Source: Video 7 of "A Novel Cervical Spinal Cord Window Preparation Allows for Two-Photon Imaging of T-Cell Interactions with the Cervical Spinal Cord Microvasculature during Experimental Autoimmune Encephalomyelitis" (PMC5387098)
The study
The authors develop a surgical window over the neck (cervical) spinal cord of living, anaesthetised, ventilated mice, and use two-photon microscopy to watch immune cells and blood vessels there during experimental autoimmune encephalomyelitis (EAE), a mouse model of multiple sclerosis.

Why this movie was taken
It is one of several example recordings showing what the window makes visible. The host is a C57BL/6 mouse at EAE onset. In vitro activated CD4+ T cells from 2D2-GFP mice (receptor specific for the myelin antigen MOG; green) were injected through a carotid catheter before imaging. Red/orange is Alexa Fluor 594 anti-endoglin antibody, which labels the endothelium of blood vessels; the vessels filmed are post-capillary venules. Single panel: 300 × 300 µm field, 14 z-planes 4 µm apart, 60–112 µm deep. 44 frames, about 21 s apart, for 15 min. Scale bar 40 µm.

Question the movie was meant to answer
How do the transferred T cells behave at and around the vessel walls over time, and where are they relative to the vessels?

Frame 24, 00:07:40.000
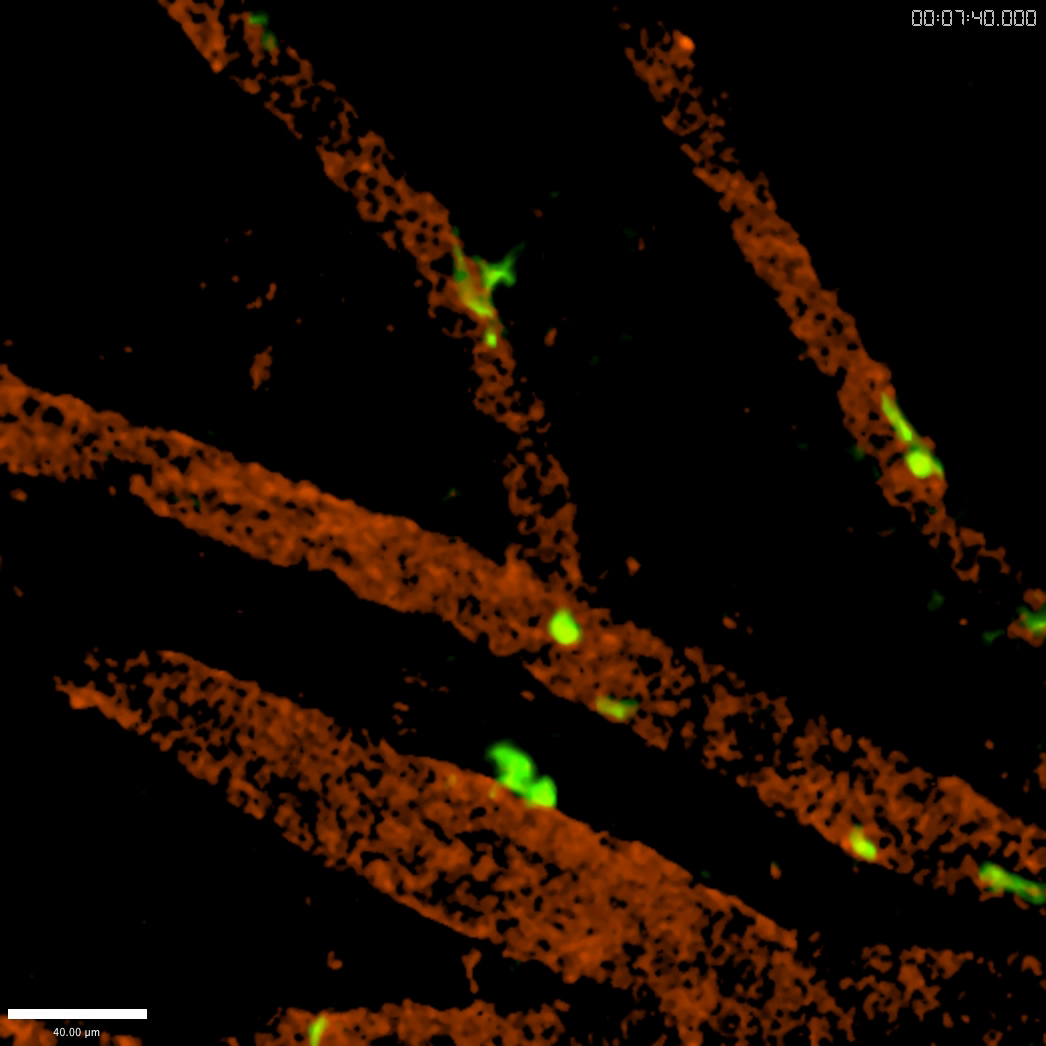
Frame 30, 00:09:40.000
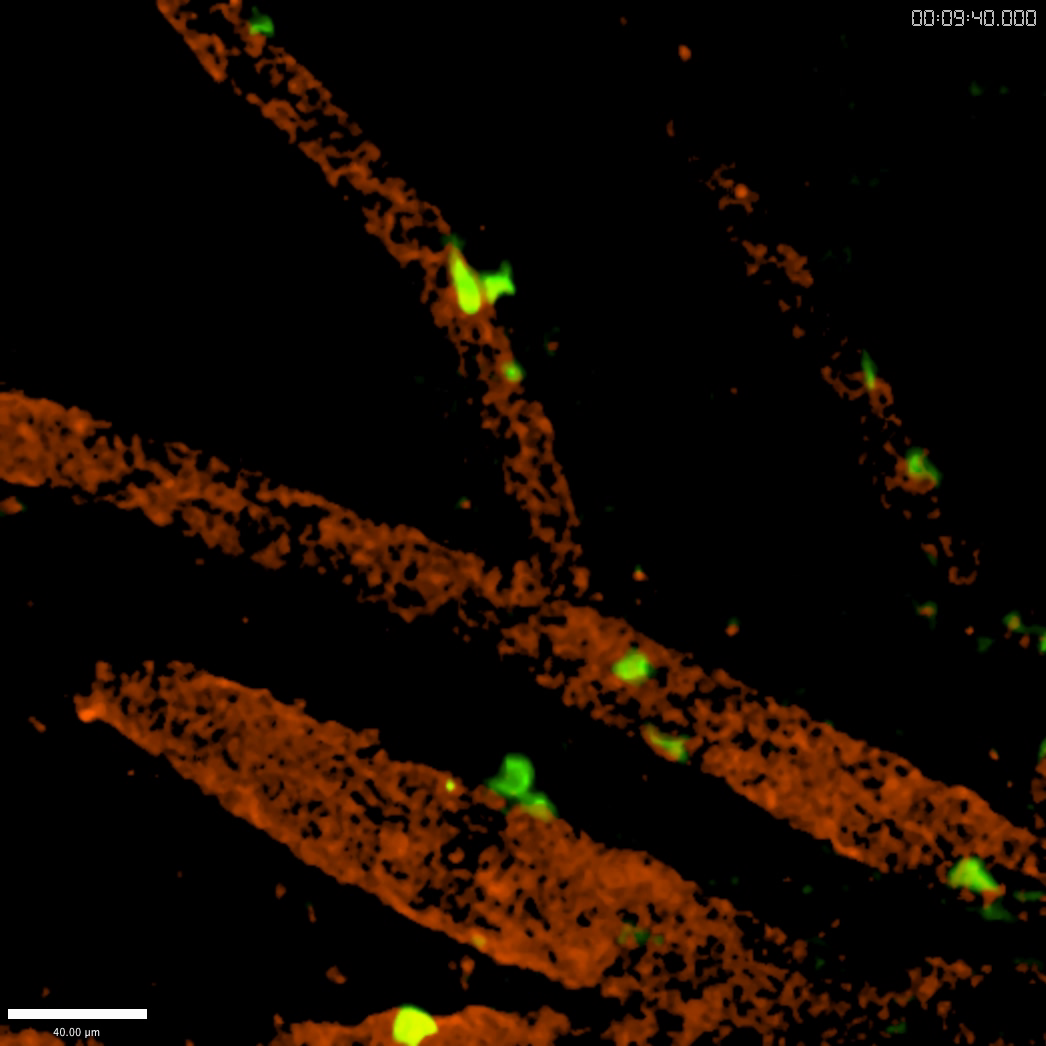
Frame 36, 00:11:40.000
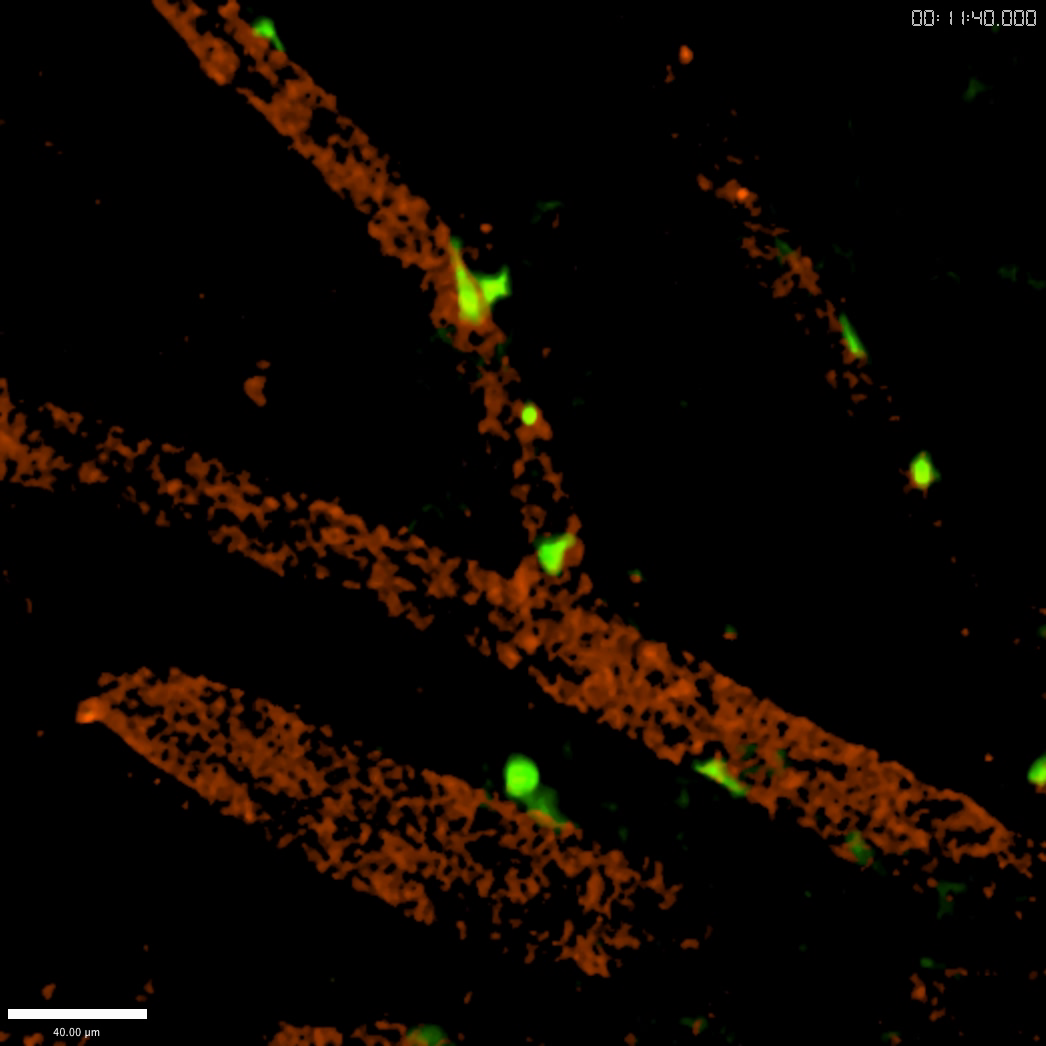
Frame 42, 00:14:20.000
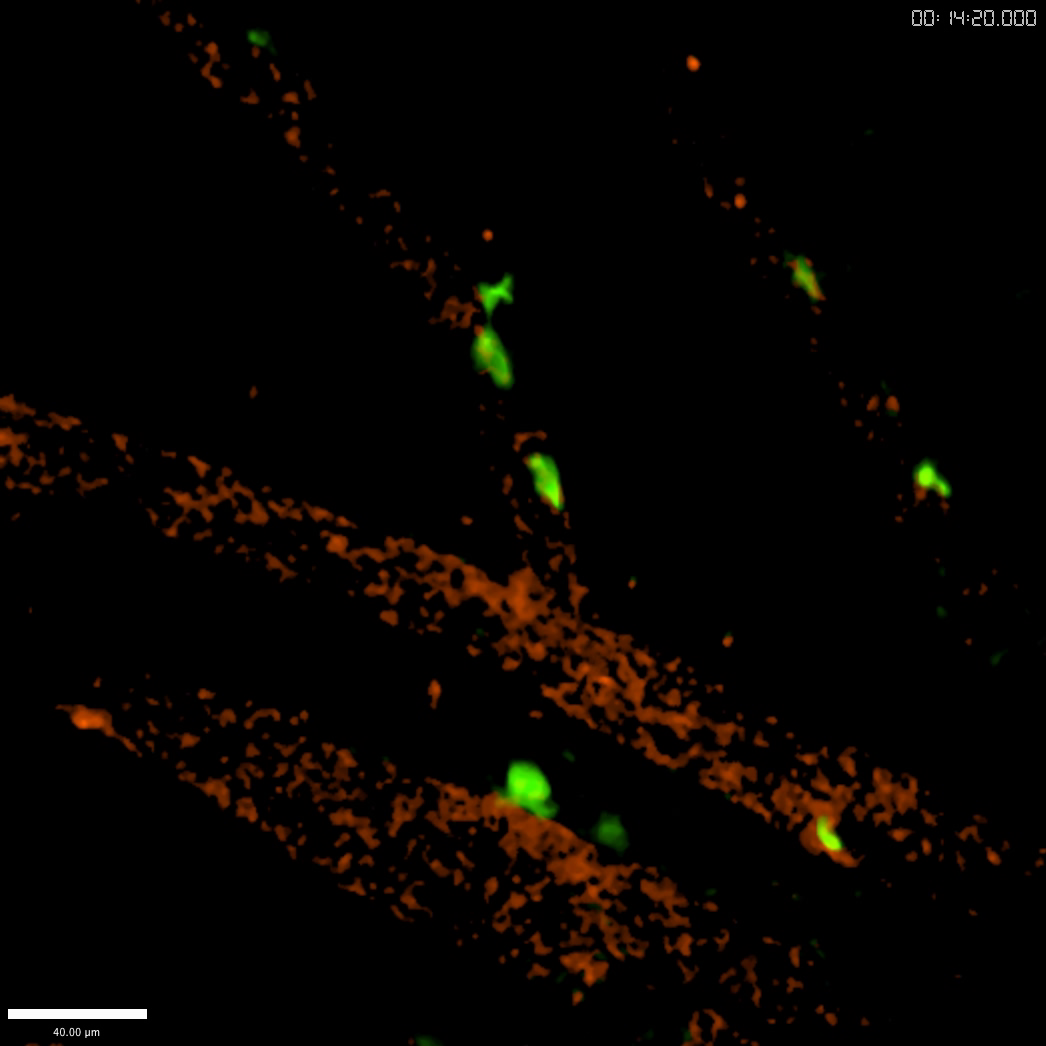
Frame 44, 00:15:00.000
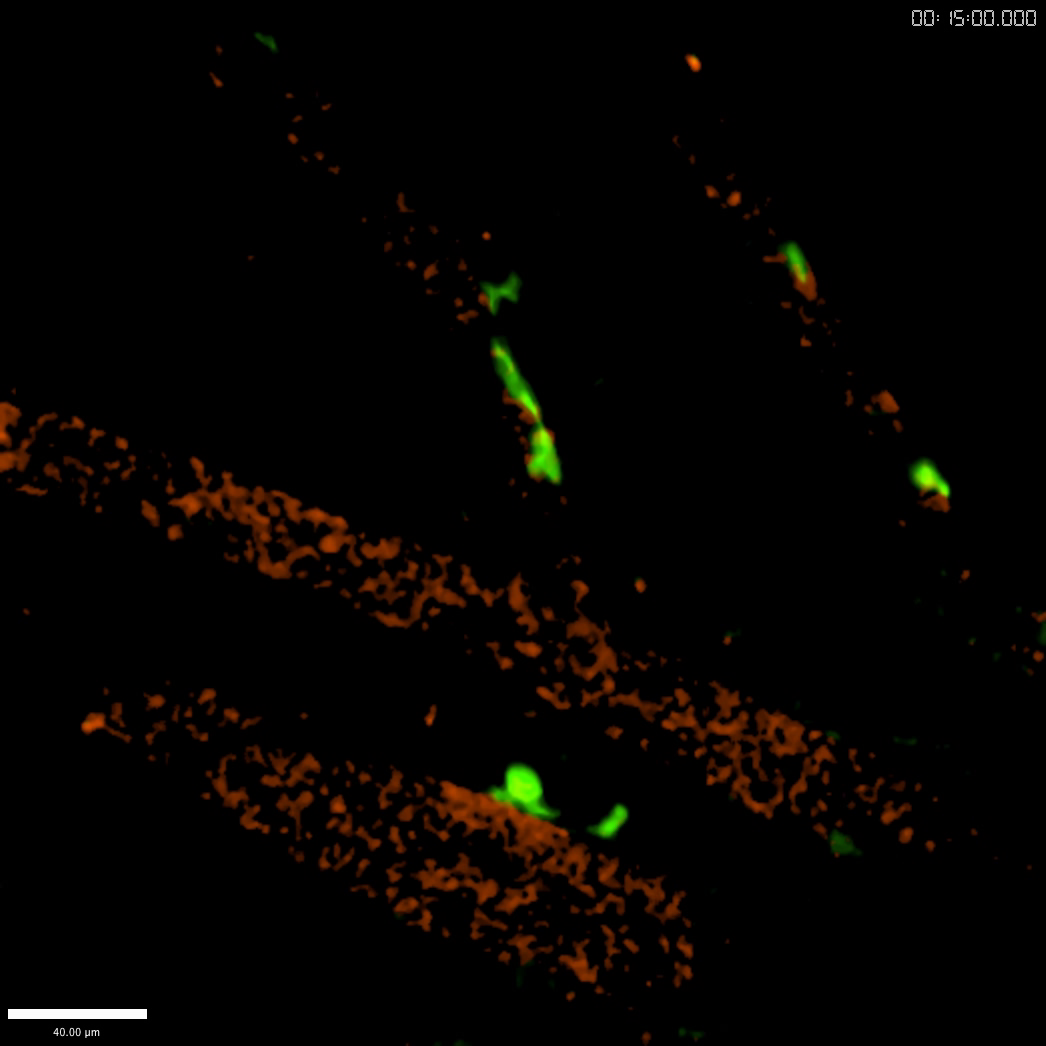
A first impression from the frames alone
A small forked GFP piece stays outside the wall after the luminal crawler leaves, linked at first by a thin strand. Seen: the outer piece becomes forked by about 06:20 and stays put. When the bright body slides down the wall after 12:00, only a thin strand joins them, and by 15:00 there is a gap. My notes read this as two cells. The outer piece looks smaller than most T cells here, so a second reading remains open: one cell pushed a process through the wall, abandoned the crossing and left GFP-bearing cytoplasm outside. A tether between two T cells, or between a T cell and a phagocyte holding GFP, would look the same. Aborted crossing or a cross-wall contact would both be biologically notable. Which it is remains inference.

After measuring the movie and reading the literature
T cell leaves a stationary green body outside
In one place in one movie, a green T cell on a spinal-cord venule parted from a forked, nearly stationary green body just outside the vessel; two cells in contact is somewhat likelier than a cell leaving a piece of itself, but the data cannot settle it.

The decisive tests cannot be run on this file: single z-planes, nuclear and phagocyte markers, and longer following. Everything below rests on one pair of bodies in one mouse, seen in projection.

A bright T cell on the upper venule is joined to a forked green body lying just outside the vessel. After about 12 minutes the T cell slides down the wall. The joint thins (20, 27, 18 in frames 41-43) and is absent in frame 44, the last, with a gap of about 6 um. That part of the first reader's note is right.

Two details change its meaning. The outer body is present from frame 1. When separable it covers 35-68 um2, similar to isolated GFP objects in this field (medians 49-57 um2), so small size does not mark it as a fragment. The joint also weakened earlier, in frames 10-13, and recovered by frame 14. But only frame 12, a dim one, shows a complete gap; faint signal persists in frames 11 and 13.

The strand does not prove shared cytoplasm. Two other close pairs in the movie show bridges: the T cell with a climbing cell (80 in frame 44, zero in frames 42 and 43) and with a small particle (up to 88). The particle's origin is unknown, so it is an imperfect control.

I favour two cells in intermittent contact, about 60%. Against it stand the joining band in most frames, the single-frame early gap, the outer body's lack of movement (within about 5-7 um), and a separated area close to the joined area. One cell still joined by an unseen thread is about 20%, an abandoned crossing that left cytoplasm outside about 15%, projection overlap about 5%. Red label fades unevenly, suggesting focal drift, so the wall is poorly placed at the separation. Frame 38 lacks green.

One of five other movies, S1, contains a single partly similar event, a green mass that divides and rejoins. It could be one stretching cell, so it does not favour either reading. The other four were only sampled.

The source paper says two T cells undergo diapedesis here, without positions, and takes a protrusion outside the lumen as the start of diapedesis. The passages and Figures 5-7 that I opened report no fragment or abandoned crossing. The nearest opened work describes T cells contacting perivascular phagocytes in EAE after exit; tethers and fragments at vessel walls are known in neutrophils. What is left as new is one unproven instance.

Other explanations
1. One T cell astride the wall that gave up crossing and left GFP-bearing cytoplasm outside: about 15%.
For: joined in most frames before f38; the strand narrows then vanishes; no independent movement of the piece; faint link in f11 and f13.
Against: piece is cell-sized; f12 gap; comparable bridges between other close objects.

2. One T cell still joined by a thread too dim or out of depth in f44: about 20%.
For: the zero neck is in one final frame; uneven red loss suggests focal drift; planes 4 um apart; f12 shows that a zero neck can be followed by rejoining.
Against: nothing above threshold 10 across 6 um in f44, and progressive thinning over f40-43.

3. Projection overlap without contact: about 5%.
For: projected data; other objects give bridges up to 88.
Against: the join persists f14-37, about 7.5 minutes.

Phagocyte versus second T cell as the outer body is not separable.

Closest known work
Nearest: PMC5116921 (opened), review of live imaging in EAE: T cells crawl in leptomeningeal vessels, exit, scan the outer wall and contact perivascular phagocytes. Same: EAE, T cells, partners beside the wall. Differs: contact is described after exit. Left as new: only a possible contact or tether between a wall-associated T cell and a body outside, in one pair, unproven.

PMC13694715 (opened): wild-type and Gpr84-deficient neutrophils form tethers, and fragments are deposited in lumen and below endothelium, more in mutants. Same: tether and leftover. Differs: neutrophils, cremaster, failed de-adhesion.

PMC10431918 (opened): extravasating GFP+ leukocytes stretch before the rear detaches. Differs: body outside, tail trapped, the reverse geometry.

PMC9715433 (opened): T cells crawl in a perivascular channel of lymph-node venules. Differs: tissue, no strand.

PMC8284598, PMC7190919 (abstracts only): neutrophil reverse transendothelial migration. Differs: whole cells return.

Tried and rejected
- "Appears at frame 20": rejected; present from f1.
- Small size as proof of a fragment: rejected; 35-68 um2 against medians of 49-57.
- Strand as proof of one cell: rejected; 2 other close pairs show bridges. The converse, that it proves two cells, is not shown either.
- Four-frame early separation: narrowed to one clear gap frame, f12.
- S1 as support for two cells: dropped; it fits one stretching cell equally.
- Red/green ratio for luminal position: uninformative.
- GFP conservation: not usable.
- In-plane drift: cannot open the gap, as both bodies share it; out-of-plane drift remains possible.

